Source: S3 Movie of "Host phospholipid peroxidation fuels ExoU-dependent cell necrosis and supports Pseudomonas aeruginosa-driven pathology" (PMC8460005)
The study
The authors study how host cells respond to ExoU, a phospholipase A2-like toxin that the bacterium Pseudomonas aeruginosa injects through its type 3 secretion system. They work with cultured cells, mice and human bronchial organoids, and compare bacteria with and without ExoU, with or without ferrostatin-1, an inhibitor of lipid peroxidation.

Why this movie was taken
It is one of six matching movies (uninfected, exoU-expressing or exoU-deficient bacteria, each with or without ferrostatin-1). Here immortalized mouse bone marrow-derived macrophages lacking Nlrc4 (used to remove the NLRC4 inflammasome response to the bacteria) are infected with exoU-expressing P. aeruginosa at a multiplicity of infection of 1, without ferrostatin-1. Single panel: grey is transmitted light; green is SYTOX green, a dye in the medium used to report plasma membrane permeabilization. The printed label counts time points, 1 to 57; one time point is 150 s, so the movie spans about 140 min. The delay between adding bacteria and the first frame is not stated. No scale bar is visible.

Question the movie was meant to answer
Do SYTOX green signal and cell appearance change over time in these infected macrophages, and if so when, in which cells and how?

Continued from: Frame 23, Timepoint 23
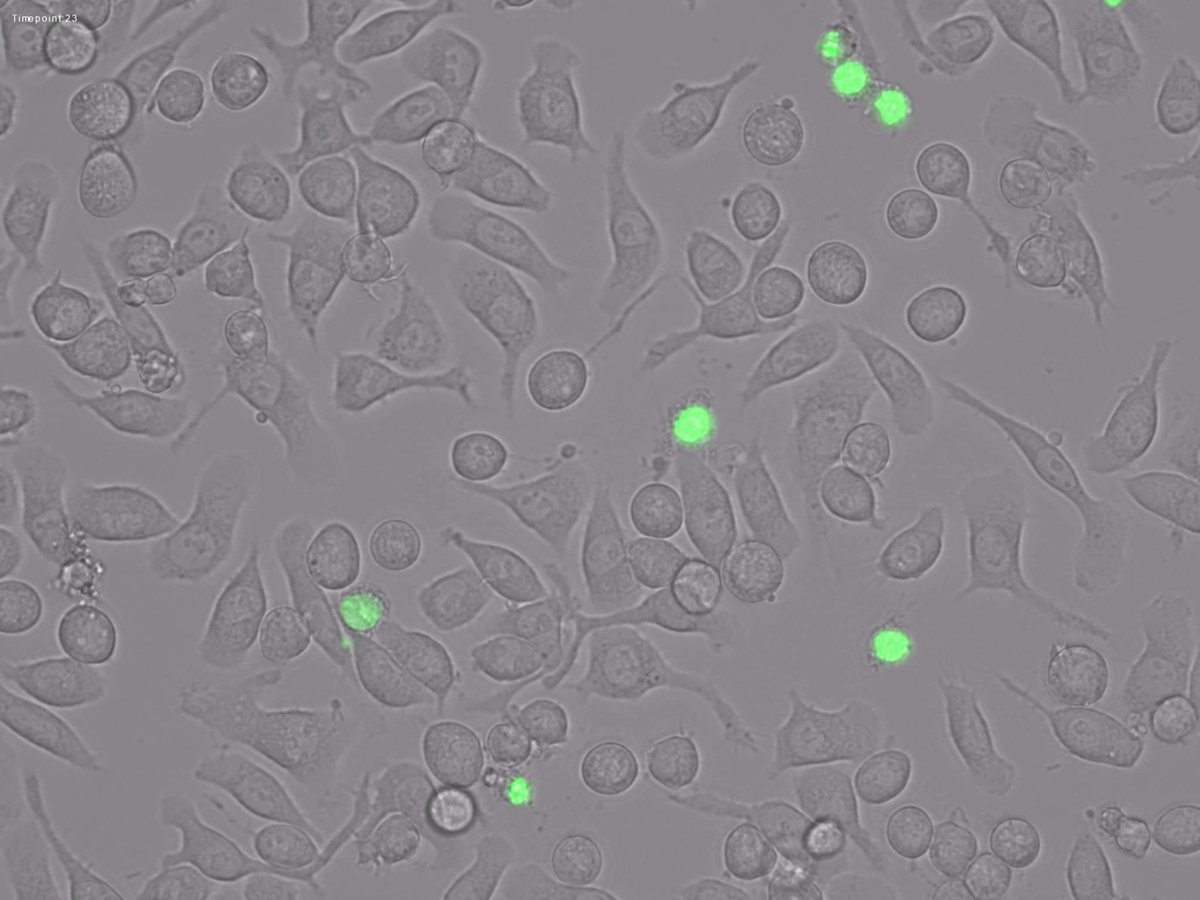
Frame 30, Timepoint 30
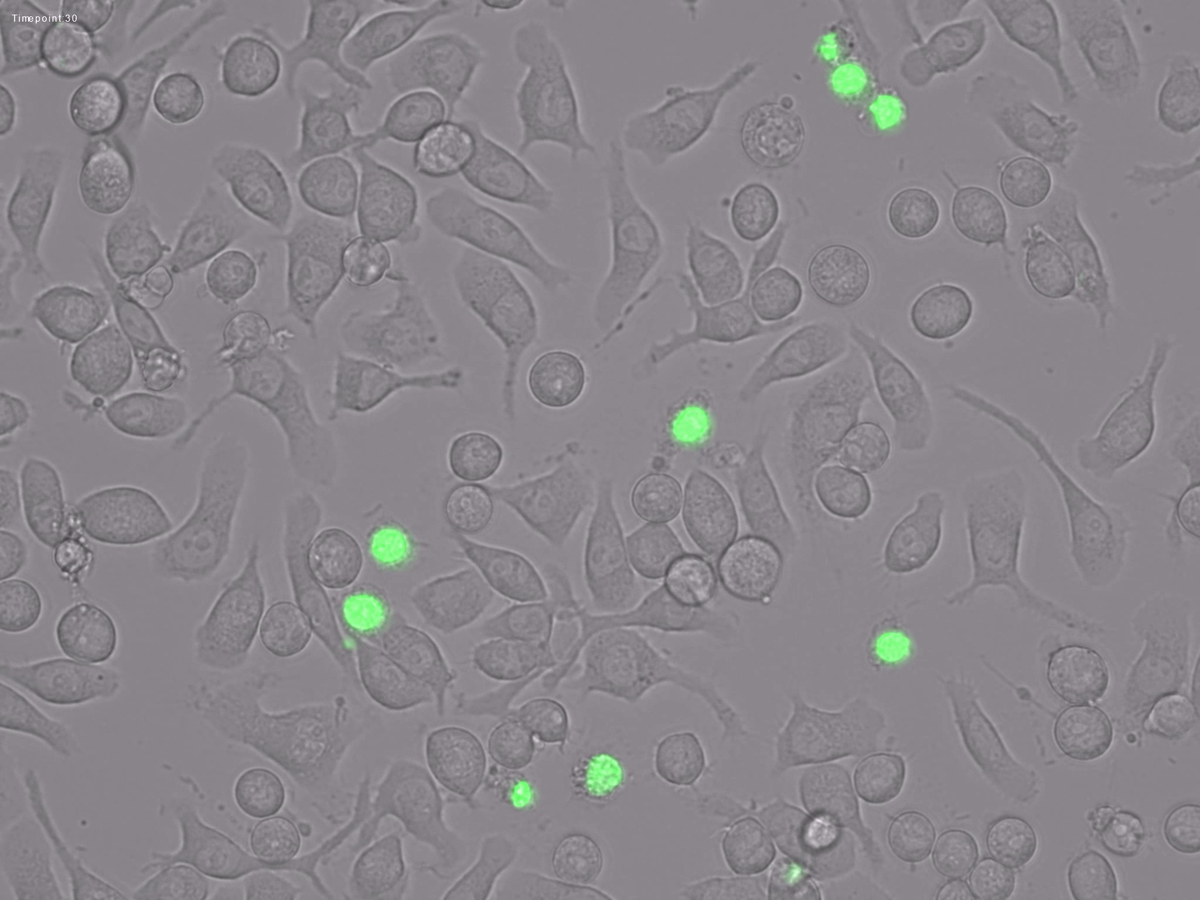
The macrophages keep failing singly: two more whole cells open in 17.5 minutes, so lysis is continuing without a clear acceleration. Both are already round, and each turns paler and more granular while excluding SYTOX. One, near the left-hand corpse, then stains patchily within a single 150 s step and is saturated 5 minutes later; the other, in the lower centre, is still loading. The left-hand corpse itself finishes loading in one step. Slow surface change followed by abrupt, lasting dye entry fits damage crossing a repair limit, perhaps through ExoU cleaving phospholipids, though lipid peroxidation could contribute.

The smooth balls formed by retraction remain sealed, one leaving a beaded trail as its tail goes, which weakens my suggestion that they were near failure. Pale granularity looks the better warning sign, and a round cell near the top now shows it unstained. A floating, refractile cell crosses the field and probably settles beside another round cell, still sealed, so detachment need not mean lysis.

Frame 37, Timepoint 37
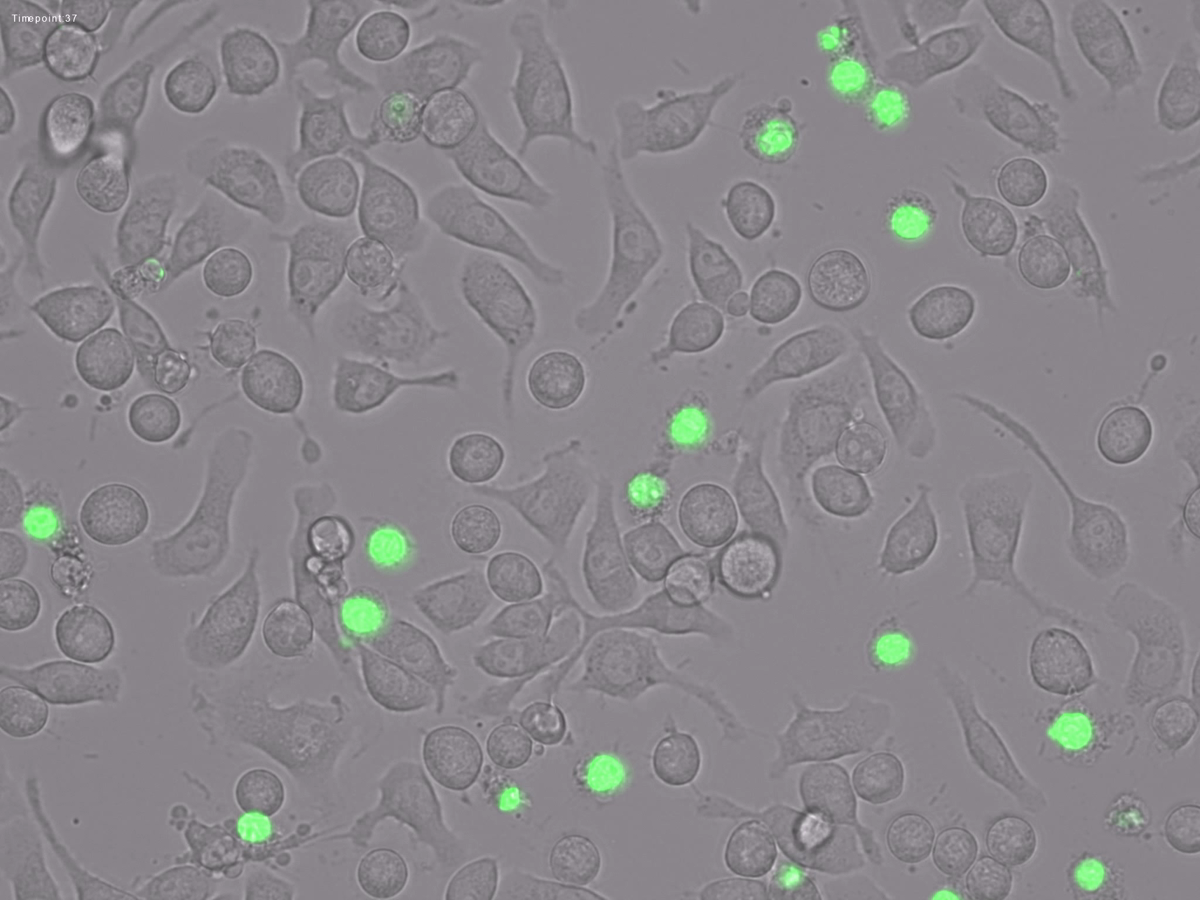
Macrophage lysis is now accelerating, which updates my last note: about eight whole cells fill with SYTOX in 17.5 minutes, and another near the upper left is just starting. They are scattered, some touching no corpse, so this looks like many separately damaged cells reaching their limit, possibly as ExoU injection accumulates, rather than death passing between neighbours.

The pale, granular cell near the top does open, but its nucleus loads over more than 10 minutes. The isolated round cell nearby goes from smooth and sealed to bright within 5 minutes. Another pale, granular cell below them still excludes dye, so that texture signals risk but not imminent failure. The variable loading suggests leaks of different size or growth rate.

One round macrophage beside the left-hand corpses blebs within a single 150 s step and breaks into refractile, unstained bodies, resembling apoptosis with membranes still closed; a branched one at the lower left is just beginning to do the same. Several spindle or branched macrophages also retract into sealed balls, some with beaded tails, so cytoskeletal collapse or detachment can precede, or occur without, permeabilization.

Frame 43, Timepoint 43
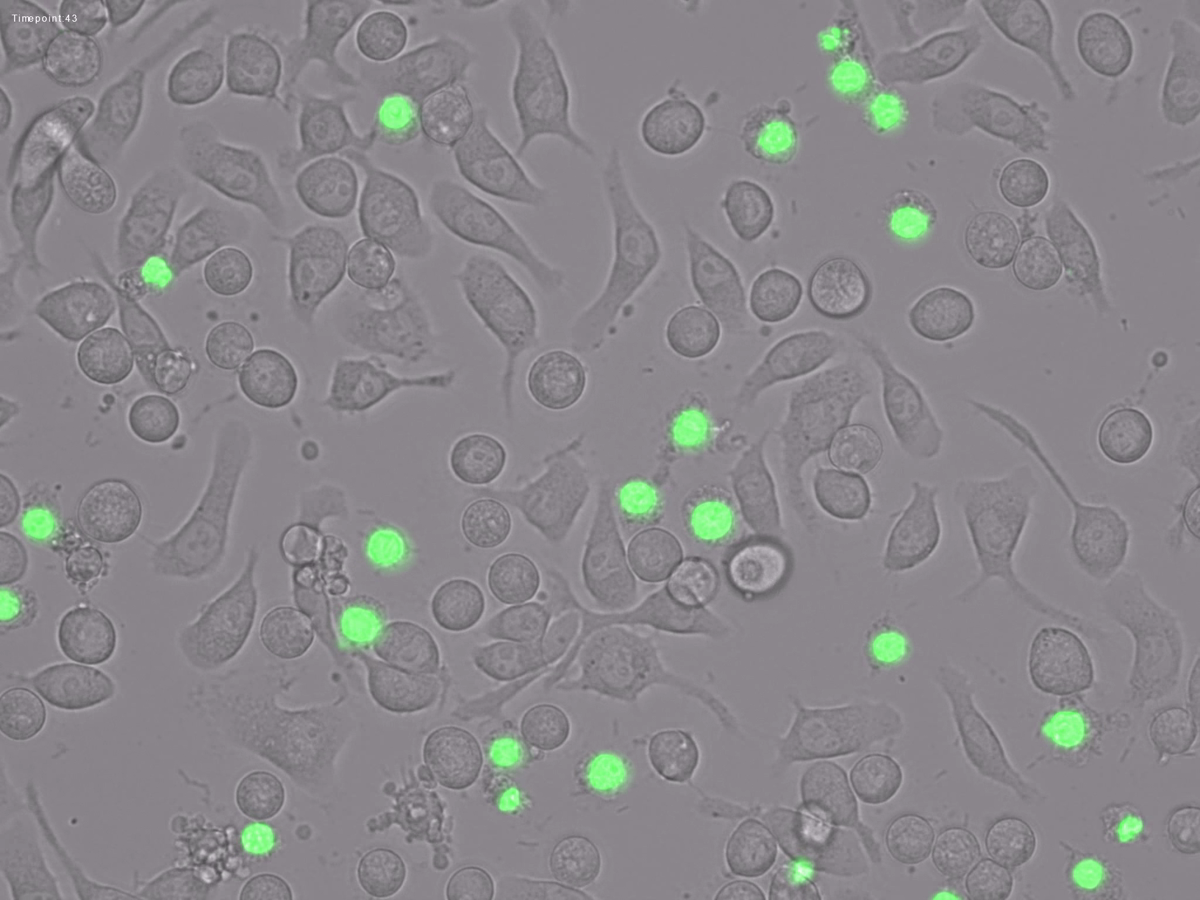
Macrophages continue to fail singly, but the acceleration I reported is not sustained: about three whole cells begin taking up SYTOX in 15 minutes, while several earlier leakers finish loading. The round cell beside the central corpses shows the sequence clearly. Its smooth outline breaks into a coarse, granular surface within one 150 s step while its nucleus is still unstained, then the nucleus stains patchily and saturates within another 5 minutes. A small round cell lower down follows nearly the same course. This abrupt loss of a smooth boundary looks like the true warning sign; speckled cells with intact outlines, including the pale one flagged earlier, still exclude dye.

A second fate also spreads: the branched macrophage at the lower left finishes breaking into unstained blebs, and a tapered one near the bottom does so within one 150 s step. This resembles apoptosis, but no death-pathway marker is shown. Macrophages in the uninfected companion movie bleb in the same way, so it may be background loss rather than a response to bacteria, although ExoU itself can cause blebbing in other cells (PMC4111512). More spindle cells round up while sealed, so loss of cell shape still outpaces loss of barrier.

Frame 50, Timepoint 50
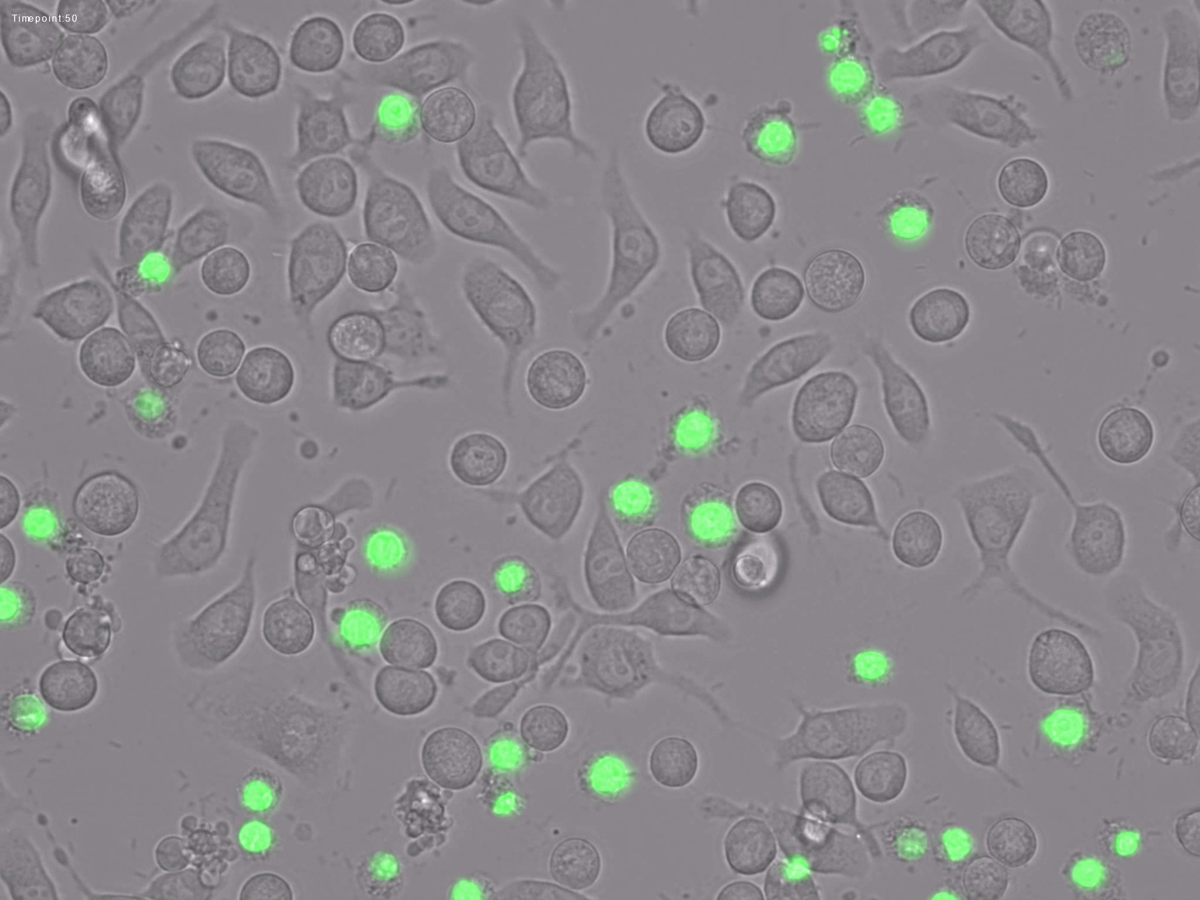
Macrophage lysis accelerates again: about nine whole cells begin taking up SYTOX in 17.5 minutes, at least four of them in the last two steps. Most were already smooth, sealed balls, so rounding may often be an early stage, though many balls still hold. A round cell left of the central corpses turns granular one step before its nucleus stains patchily, then brightens over the next 7.5 minutes. An isolated one near the upper right corner is just starting, with faint stain inside a coarse, granular body. In a lower-right group, two neighbours open about 10 minutes apart while others stay sealed. Rod-shaped particles, probably bacteria, also become more numerous between cells, roughly doubling in this interval. Rising local exposure could link such neighbours, but the scatter elsewhere still favours each cell reaching its own limit, probably through ExoU.

The middle cell of the right-hand trio swells, shows a large inner vacuole, then within one step collapses to a flat, pale ghost around a refractile, unstained body, unlike the blebbed cells. One near the left-hand corpses does form unstained blebs. The bottom blebbed cell compacts, still unstained. Several spindle cells retract, one rounding fully within 5 minutes while still excluding dye.

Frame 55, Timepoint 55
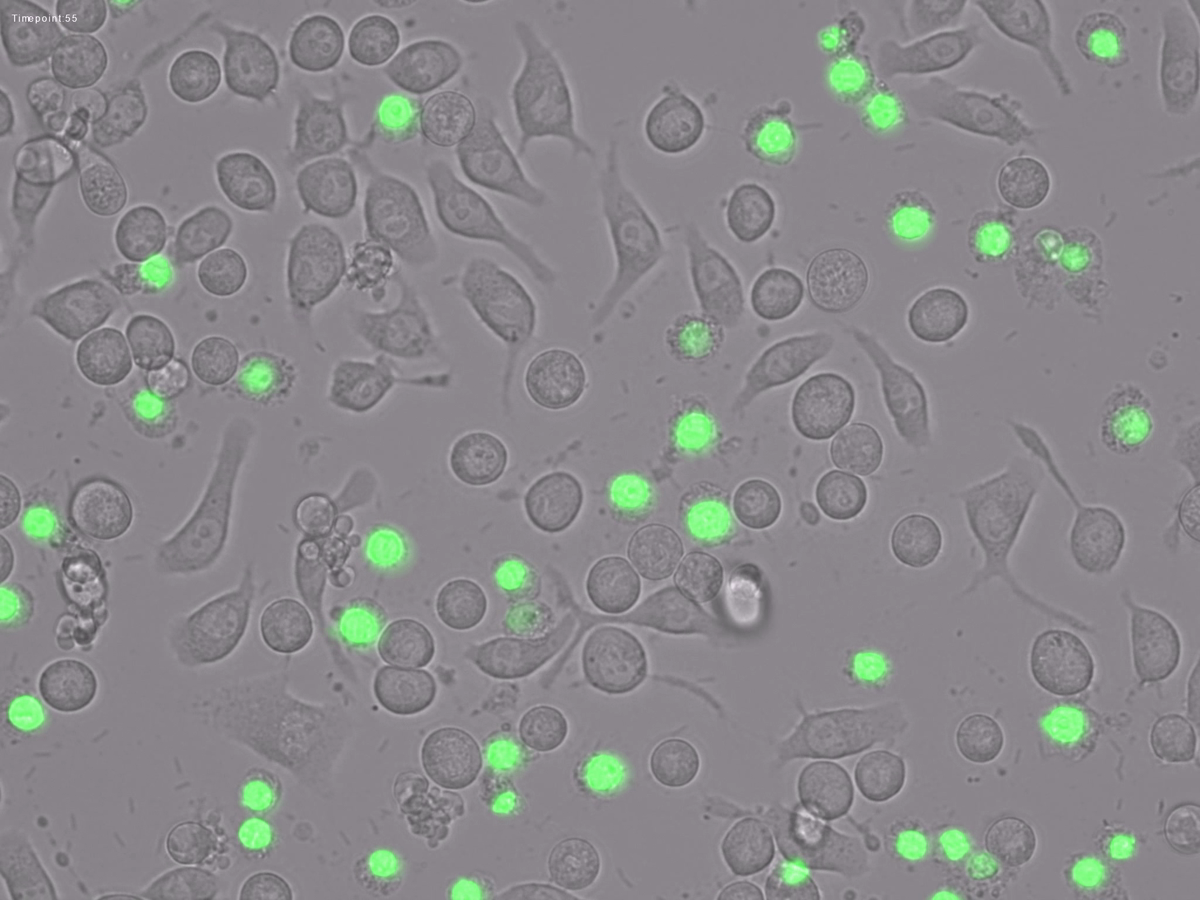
Macrophage lysis keeps up the faster pace of the last note: about eight more whole cells begin admitting SYTOX in 12.5 minutes. Most were smooth, sealed balls that became ragged and granular as stain first appeared or one 150 s step earlier, supporting boundary collapse as the near-immediate sign of failure. One is a loose round cell that drifts in, turns coarse, stains and is gone again within about 10 minutes, so some dead cells leave the field uncounted. The pale, speckled cell still excludes dye.

In the right-hand trio, one ball opens first and the other about 5 minutes later, with the collapsed ghost between them. The refractile body in that ghost now stains faintly, several minutes after the cell gave way, probably a condensed nucleus that admits dye late. A third member of the lower-right group opens too. Local bacteria or damage signals could link these neighbours, but an isolated ball at the right also opens, so contact is not required.

Several spindle or spread macrophages round up unstained, while a ball in the upper left breaks into unstained blebs. Shape loss therefore keeps supplying sealed balls, probably as cytoskeletal injury precedes a membrane limit that ExoU may be driving cells across.

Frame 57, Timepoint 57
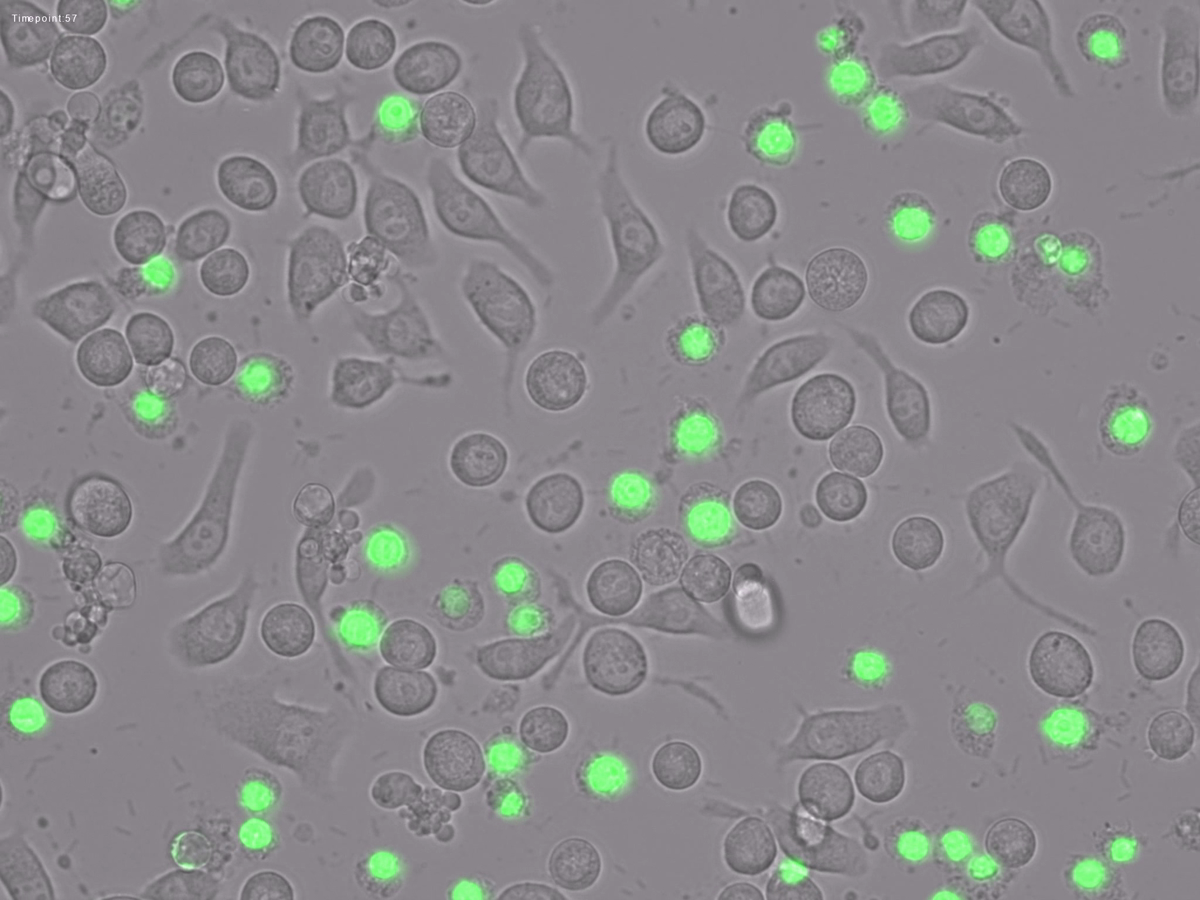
Macrophages are still failing one at a time as the movie ends, about 140 min after it began, and two cells show the order cleanly. The round cell left of the central corpses turns granular with faint SYTOX within one 150 s step, then its nucleus stains patchily. An isolated ball at the lower right turns granular while unstained, and its nucleus stains one step later. A ball in the central group has just become coarse and granular without dye, so it will probably open next. Boundary collapse thus comes with or just before leakage, as ExoU phospholipid cleavage could produce.

The blebbed macrophage at the lower left now leaks too, but SYTOX marks spots and a partial rim along the edge of its swollen round body instead of filling a nucleus. Condensed chromatin or DNA pushed to the edge would explain this in an apoptosis-like cell that leaks late. With only one stained time point, dye just starting to enter is also possible: in other cells given ExoU, it first stains the nuclear edge (PMC4111512).

A macrophage near the right edge rounds up unstained, and the pale, speckled cell still holds. Many macrophages remain sealed, so the population's response is unfinished.

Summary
Macrophages stay alive behind a sealed plasma membrane, and SYTOX reports when that barrier fails by reaching nucleic acid. ExoU is known from other work to be activated inside host cells and to cleave membrane phospholipids. Without Nlrc4, rapid NLRC4-driven pyroptosis should not mask its effect.

For about the first 15 minutes, the attached macrophages ruffled and moved while excluding dye. A refractile round cell collapsed and opened by 17.5 minutes, another opened at about 25, and the central macrophage at 35. Failures continued singly, with faster spells around 72–90 minutes and from about 110 minutes to the end. By 140 minutes there were roughly 40 stained bodies, including remnants, but many macrophages were still sealed.

In the usual sequence, a macrophage loses its processes or is already round, its smooth boundary turns granular, and its nucleus loads with lasting dye, often within 5–10 minutes. This order fits membrane damage outrunning repair, probably through ExoU. A minority instead broke into blebs that at first excluded dye.

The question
Yes: both SYTOX signal and appearance change, and the movie shows clearly when, in which cells and how. Timepoint 7 shows sealed macrophages with only loose or remnant stained material. Timepoint 23 shows the first scattered whole-cell failures, 43 many more, and 57 the largest number. Mostly round cells fail, including isolated ones, becoming granular as, or one step before, their nuclei stain. Rounding alone does not mean lysis.

This movie alone does not show the cause: injection and lipid peroxidation are not visible, and infection began at an unstated time before the first frame. The companion movies help. Counted the same way, stained bodies rise from 2 to 37 here, but only from 1 to 4 uninfected, 5 to 10 with exoU-deficient bacteria, and 6 to 15 with exoU-expressing bacteria plus ferrostatin-1. That supports ExoU driving most lysis and lipid peroxidation contributing, though each is one field with different cell density.

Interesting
1. Macrophages round up and stay sealed for very different times: one opened about 5 minutes after rounding, one after about 47, and one was still sealed after about 110. In other cells ExoU causes early rounding and actin collapse before lysis (PMC4111512), but round cells also occur without ExoU. The sequence is clear, the cause is not. Imaging actin, calcium and an ExoU injection reporter together, with catalytically dead ExoU and other effectors deleted, would test this.

2. Several macrophages bleb with closed membranes, and one later stains as a partial rim and spots. This suggests apoptosis with late leakage. Uninfected and exoU-deficient cultures show the same blebbing, so it is probably at least partly background death, not a clear ExoU response. I am moderately confident of the form, less so of the pathway. Annexin V, a caspase-3/7 reporter and a caspase inhibitor, with blebbing counted in every condition, would test it.

3. Small rods between cells are very probably multiplying bacteria. Clear free rods rise from about 2 per time point in the first hour to about 16 in the last 25 minutes, and do not rise in the uninfected, exoU-deficient or ferrostatin-1 companion movies. Rising exposure could help explain the later lysis, or bacteria could accumulate because fewer macrophages survive to engulf them; confidence in either link is low. Fluorescent bacteria, tracked alongside each cell's time of SYTOX entry, would show whether contact predicts lysis.

